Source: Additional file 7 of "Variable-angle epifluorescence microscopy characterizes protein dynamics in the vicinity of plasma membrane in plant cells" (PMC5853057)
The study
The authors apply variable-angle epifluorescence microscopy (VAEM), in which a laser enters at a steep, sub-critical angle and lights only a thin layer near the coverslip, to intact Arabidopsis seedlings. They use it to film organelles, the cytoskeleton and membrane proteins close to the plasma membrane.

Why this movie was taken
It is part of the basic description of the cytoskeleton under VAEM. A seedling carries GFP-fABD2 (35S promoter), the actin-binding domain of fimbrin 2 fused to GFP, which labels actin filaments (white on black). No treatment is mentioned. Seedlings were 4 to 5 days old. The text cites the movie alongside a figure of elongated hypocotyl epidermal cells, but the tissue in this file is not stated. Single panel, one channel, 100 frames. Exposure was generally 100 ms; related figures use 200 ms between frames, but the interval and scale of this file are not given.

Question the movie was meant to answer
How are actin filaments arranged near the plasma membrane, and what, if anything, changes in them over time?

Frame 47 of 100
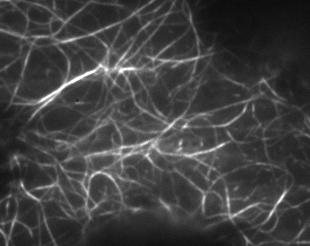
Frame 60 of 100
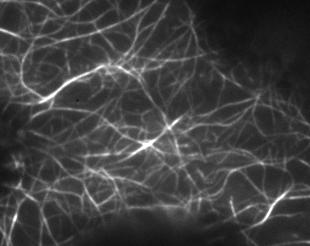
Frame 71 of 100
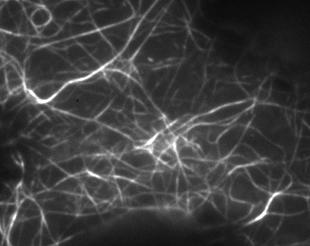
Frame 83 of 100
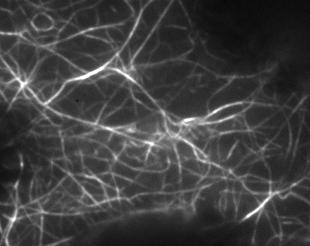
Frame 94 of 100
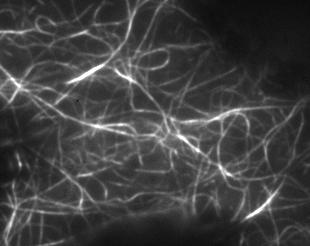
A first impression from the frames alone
Bright bundle signal appears to pass in order from the upper shaft, round its lower bend, to a re-formed star node. Seen: near frames 49-54 the shaft is bright and the curved strand beyond its lower end is thin. By frames 60-66 the bend has brightened and continues up a curved left limb. By frames 71-77 the bend and limb are among the brightest actin, and the bend starts to stand apart from a separate bright rod higher on the shaft. By frames 83-85 the star is bright, the bend is thin and only the rod remains on the shaft. The notes record these as separate partner swaps; the order along one path is not described. Established: myosin XI can drag actin, and bundled filaments can slide or be recruited. Inference: bundle mass may move directionally along an existing track. Independent brightening and dimming at each site is the simpler alternative.

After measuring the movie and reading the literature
Actin strands merge sideways, not along a track
In one plant cell, a bright signal that seemed to run along an actin cable is better explained, at least in part, by neighbouring strands joining side by side and later parting.

Does actin mass travel from a thick shaft, round a bend, to a star-like crossing in frames 51-85? The test that would settle it, a bleached mark, cannot be run on this file, and only one event in one cell is available.

The brightening is real. The limb between bend and star rises 7.8-fold to frame 71 and the star 4.4-fold to 87; no site among 260 gained more than the limb. Intensity is flat overall and drift is small. There is also some order: limb, star and upper left reach half-rise at 61, 65 and 73.

The order does not start in the shaft. The bend is bright from the first frame and its small rise follows the limb's. The rod dips, then ends brighter than it began. When signal is lost the limb dims at 77-80, before the bend at 82-83, and the path sum is not conserved. Fine texture on the bundle is stationary in 20 of 25 windows at lag 1; at lag 2, 13 are stationary, 4 move towards the star and 8 the other way, and lag 4 is scattered. Artificial motion up to 9 px per frame was recovered. A bundle with no texture could slide unseen, and clipping hides some mass.

What is seen instead is sideways grouping. On 9 of 9 cross-sections of the limb, two ridges at frame 55 become one by frame 70. On the 4 nearest the bend the lower ridge can be watched moving in between frames 61 and 67; on the other 5 the approach is not continuous. A second ridge returns on 7 of 9 as the limb dims (stills).

Two results count against this as the whole story. The upper strand had already brightened in place before the lower one arrived, and signal in a wide sector rises too. New strands, or strands rising into the thin lit layer, must contribute; illumination depth does vary in this set-up. Whether crosslinkers or myosin drive any of it is untested. The mid-shaft gap is likewise unexplained.

The source paper already says of this movie that filaments bundle by a 'zipper-like motion'. Its Figure S4 is this recording, appears to end as the limb starts to brighten, and marks other sites. The nearest opened review describes catch-and-zipper bundling and suggests unbundling and myosin-dependent sliding. What remains here is one traced example.

Verdict: the brightening is real, transport is not supported, and lateral bundling with partial reopening is the ordinary and likeliest account, about 70%.

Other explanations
(a) Directional movement of mass from shaft to star: about 10%. For: limb, star and upper-left sites reach half-rise in that order (61, 65, 73); mid-shaft loses signal while the limb gains; a minority of texture windows move starward. Against: bend half-rise follows the limb's, the limb dims before the bend, the rod recovers, most texture is stationary or moves hubward, the sum is not conserved. A uniform bundle sliding without texture would be invisible and clipping hides mass, so this is not excluded.
(b) Filaments entering and leaving the thin illuminated layer: about 15% as main cause, likely a contributor. For: wide-sector rise; the upper ridge brightens in place; illumination depth varies across the field. Against: in-plane convergence near the bend.
(c) Local assembly or severing as main cause: about 5%. For: in-place early brightening. Against: the later peak coincides with the merge.
(d) Separately, the mid-shaft thins and a gap opens near 16-32 px from frame 68: severing, unbundling and sliding apart cannot be distinguished.

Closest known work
PMC5853057 (source, opened): nearest; same movie, zipper-like bundling stated. Left over: the tracing of this one site and its partial reopening.
PMC3426786 (opened, passages): review; 'catch and zipper' bundling, with bundling, unbundling and myosin-dependent sliding suggested to reorganise the cortical array, citing Smertenko 2010. Differs: no single path traced.
PMC13280191 (opened, passages): hypocotyl GFP-fABD2 VAEM; cites catch-and-zipper and, from Cai 2014, myosin XI forces that buckle filaments; its model leaves out crosslinkers and myosin.
Smertenko 2010 and Cai 2014 were not opened.

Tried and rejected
Corrections to my first version: zero-speed windows at lag 2 are 13 of 25, not 15; the shared onset at frame 48 was an edge of the search window (full-range minima are 44 for limb, 47 for star); speeds up to 9 px/frame are now controlled; reopening is 7 of 9 lines, not general. Travelling peak: not found, but texture-free sliding is untestable. Mass conservation: failed, weakened by clipping. The automatic path before about frame 53 follows another strand, so early path values in the limb are unreliable; discs and cross-sections avoid this. Montage of the 16 brightening boxes was not scored and is not used as evidence of repetition.

